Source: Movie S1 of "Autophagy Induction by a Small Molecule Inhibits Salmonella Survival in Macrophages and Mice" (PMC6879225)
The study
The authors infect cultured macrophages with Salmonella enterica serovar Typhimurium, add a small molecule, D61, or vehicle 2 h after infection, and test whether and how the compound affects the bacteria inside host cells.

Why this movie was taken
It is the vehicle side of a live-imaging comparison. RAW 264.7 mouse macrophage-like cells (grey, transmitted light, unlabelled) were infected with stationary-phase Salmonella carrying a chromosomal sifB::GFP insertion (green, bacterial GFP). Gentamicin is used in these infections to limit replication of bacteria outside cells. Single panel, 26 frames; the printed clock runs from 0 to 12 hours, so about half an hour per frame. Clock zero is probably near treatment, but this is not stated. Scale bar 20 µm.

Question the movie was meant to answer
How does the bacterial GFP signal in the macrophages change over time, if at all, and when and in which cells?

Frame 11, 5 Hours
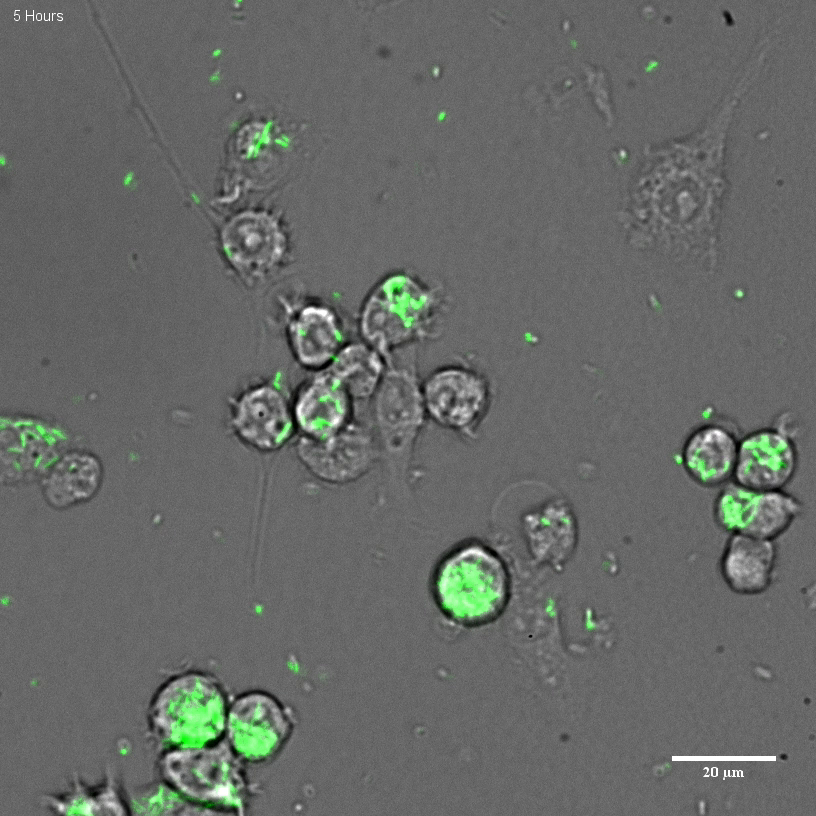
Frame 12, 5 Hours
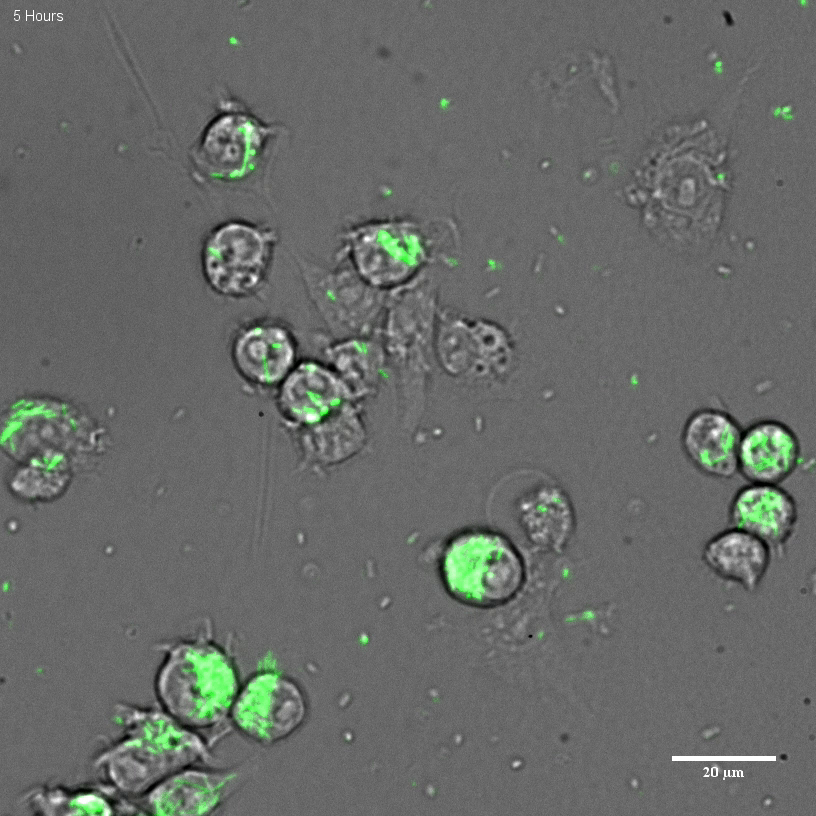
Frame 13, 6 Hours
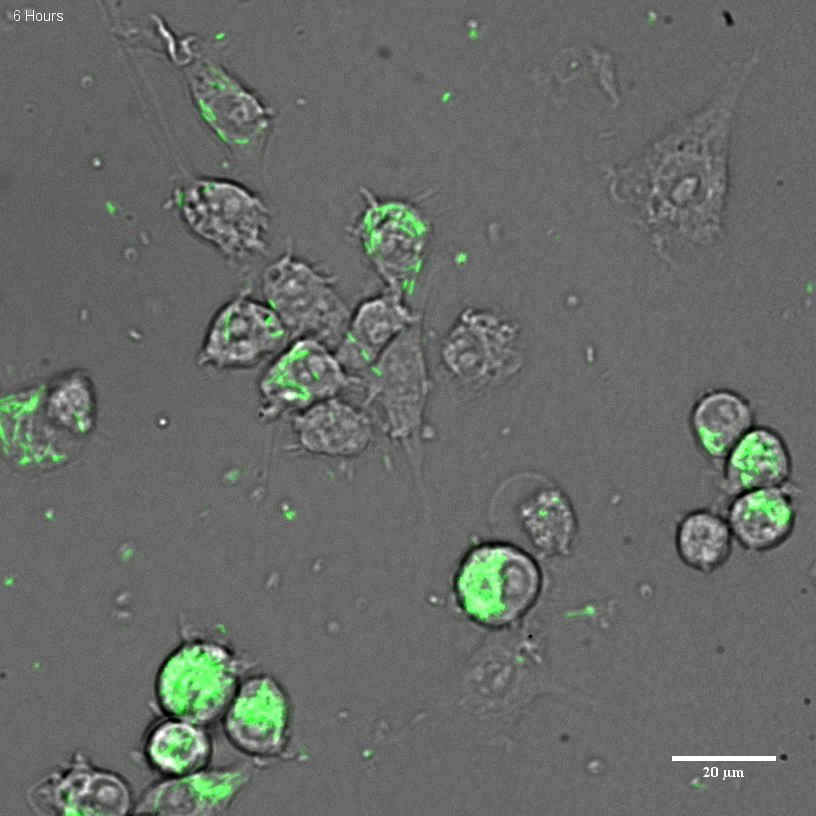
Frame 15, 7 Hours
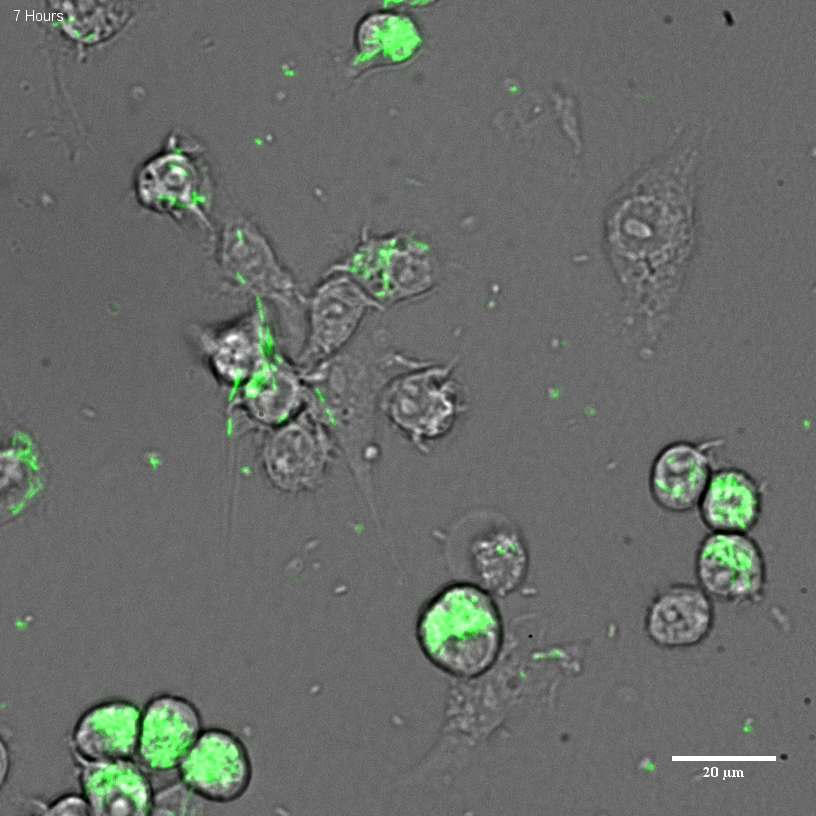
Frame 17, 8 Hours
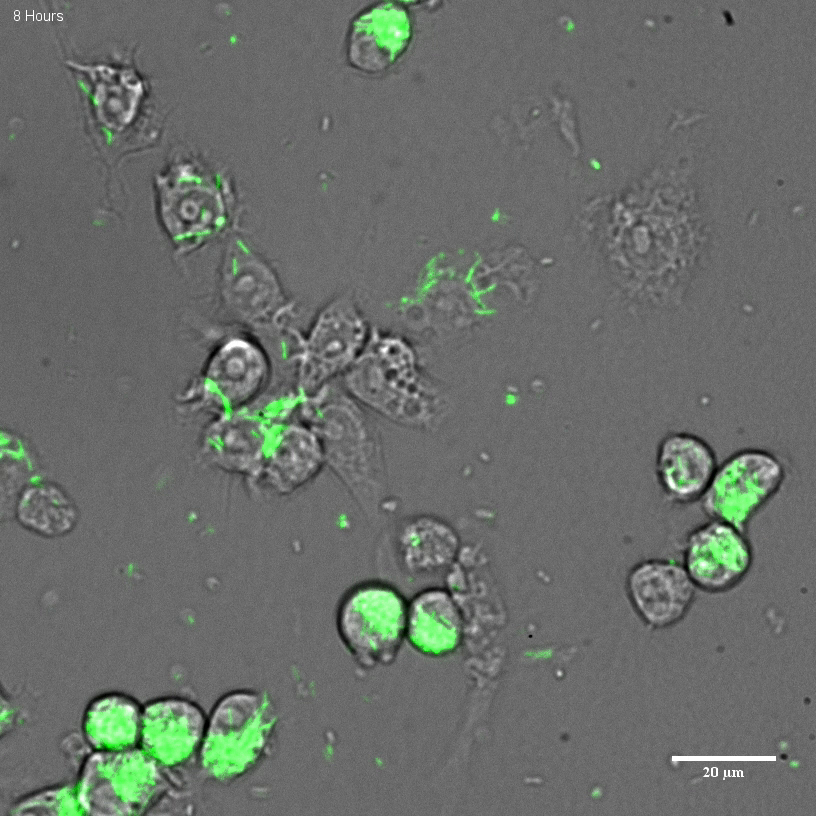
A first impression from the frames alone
Sister macrophages take opposite infection courses after one division. Seen: both daughters inherit GFP-positive bacteria, the left one fewer. It dims from about 7 hours to roughly a fifth of its 5-hour signal, while its sister stays packed and roughly doubles. Rods in the blebbed cell do not dim in the same way, so bleaching is a poor explanation. Sisters share the same history up to division, so the split must come from inherited dose, vacuole quality or a host state that diverged within hours. Inference: a threshold number of bacteria or vacuoles may be needed to hold a host permissive, so unequal division could cure one branch of a lineage. Reduced sifB expression in living bacteria would look the same.

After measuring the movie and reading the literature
Sister macrophages diverge after splitting their bacteria unequally
In one of three tracked vehicle divisions where both daughter macrophages received glowing Salmonella, the daughter given about a third of the glow slowly lost most of it while her sister's rose two- to threefold; why is untested.

The causal idea cannot be tested with this movie: there is one GFP reporter, no viability or vacuole marker, and one clear untreated event. What follows is an observation about GFP.

A macrophage at the right of the vehicle movie divides between frames 9 and 10, and both daughters receive Salmonella. At frame 11 the left daughter holds about a third of the pair's signal. It stays level for about an hour and a half and then falls to 0.18 of its starting signal, or 0.28 without a threshold and with a tighter mask. Her sister rises 2.2- to 3-fold. The first reader saw this correctly and understated the sister.

Bleaching does not account for it: rods in a nearby blebbed cell keep their brightness for 12 h, though bacteria outside cells were too variable to serve as a second control. Defocus is unlikely, since the nucleus is sharp and the haze does not grow. Killing, growth arrest and reporter shutdown cannot be told apart.

The count is small: 1 of 3 tracked vehicle divisions with both daughters infected. In another, also split about 38/62 but far more heavily loaded, the low daughter rose to 1.29x and the high one fell to 0.75x. In the third both stayed level or rose. A fourth was all-or-none, and its empty daughter stayed essentially empty while touching infected cells. In the D61 movie the low daughter of one 19/81 split doubled, then lost its signal, but the drug is present.

The proposed threshold on inherited number fared badly. Three of three cells measured early in the movie, including the same parent, rose two- to fourfold from signals at or below what the failing daughter inherited. One of them, not seen to divide, later fell to 0.57x over two hours and recovered, so GFP loss needs no division, although the daughter's loss was deeper and lasting. A time-dependent threshold, vacuole identity, host state and coincidence remain open.

The source paper pools GFP (Fig 1E; Fig 3; Fig S3B), with no mention of host division in the parts searched. The nearest paper opened, on Cryptococcus in macrophage-like cells, already establishes unequal and all-or-none inheritance (PMC2535564). Macrophages differing in Salmonella growth is also known (PMC13349091). What remains is a single Salmonella example of infected sisters diverging, which my ten searches did not find described. The test is many tracked divisions with constitutive bacterial and vacuole markers.

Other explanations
1. Reporter shutdown in living bacteria. For: rod brightness halves; long thin rods at frames 16-20. Against: GFP area also falls threefold, though a threshold makes dim rods vanish from area too, so this is weak. About 0.3.
2. Focus or cell shape. For: single plane; the comparison cell fell to 0.57x and recovered. Against: L's nucleus is sharp, its haze does not rise, no recovery. About 0.06 as the whole cause.
3. Bleaching or display change. Against: steady blebbed-cell rods, brightening sister. About 0.02.
4. Mistaken identity. Against: four cells separable at each step, though frames are 30 min apart. About 0.02.
5. Transfer to the touching sister or expulsion. For: contact at frames 15-17. Against: gradual loss, no transfer or shed cluster seen. About 0.05.
6. Gentamicin entering L (protocol adds 40 µg/ml, removal not described in the part read). It would have to affect L and not R; a route to restriction, not excluded.
7. Coincidence: ordinary cell-to-cell variation, with division incidental. Compatible with 1 of 3 and with; probably the strongest rival to a division-based cause.

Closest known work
Nearest: PMC2535564 (opened in passages). Macrophage-like cells dividing with Cryptococcus pass cargo to one or both daughters, more unequally than chance through phagosomal fusion; it discusses a clean daughter and that dividing the load might let the host kill it. Same: unequal and all-or-none inheritance. Different: yeast, and extrusion was the outcome followed. Left as new: one Salmonella example in which two infected sisters' GFP then goes opposite ways.
PMC4936369 (opened in part): clustered Salmonella block cytokinesis in epithelial cells; here infected RAW cells complete division.
PMC13349091 (opened in passages): Salmonella replicates in only some macrophages, linked to glucose uptake; not sisters.
PMC3427505 (opened in passages): heterogeneous macrophage susceptibility; assumes no division over 3 h.
PMC9600446 (opened in passages): iNOS variation and Mycobacterium growth; analysis stopped when a microcolony split between daughters.
PMC12782431 (abstract only): Salmonella growth heterogeneity by fluorescence dilution.

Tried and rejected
Bleaching; defocus as whole cause; identity swap; fixed dose threshold (3 of 3 early low-signal cells rose). Free bacteria as a brightness reference: median 126 to 82, per-frame 60-142, drifting down and too noisy to use; taken alone it leans towards some dimming over time. D61 daughters not measured after frame 19, when the high daughter spreads and its rods look extracellular. Circular masks were hand-placed; divisions were found by eye, so N is not a complete census.

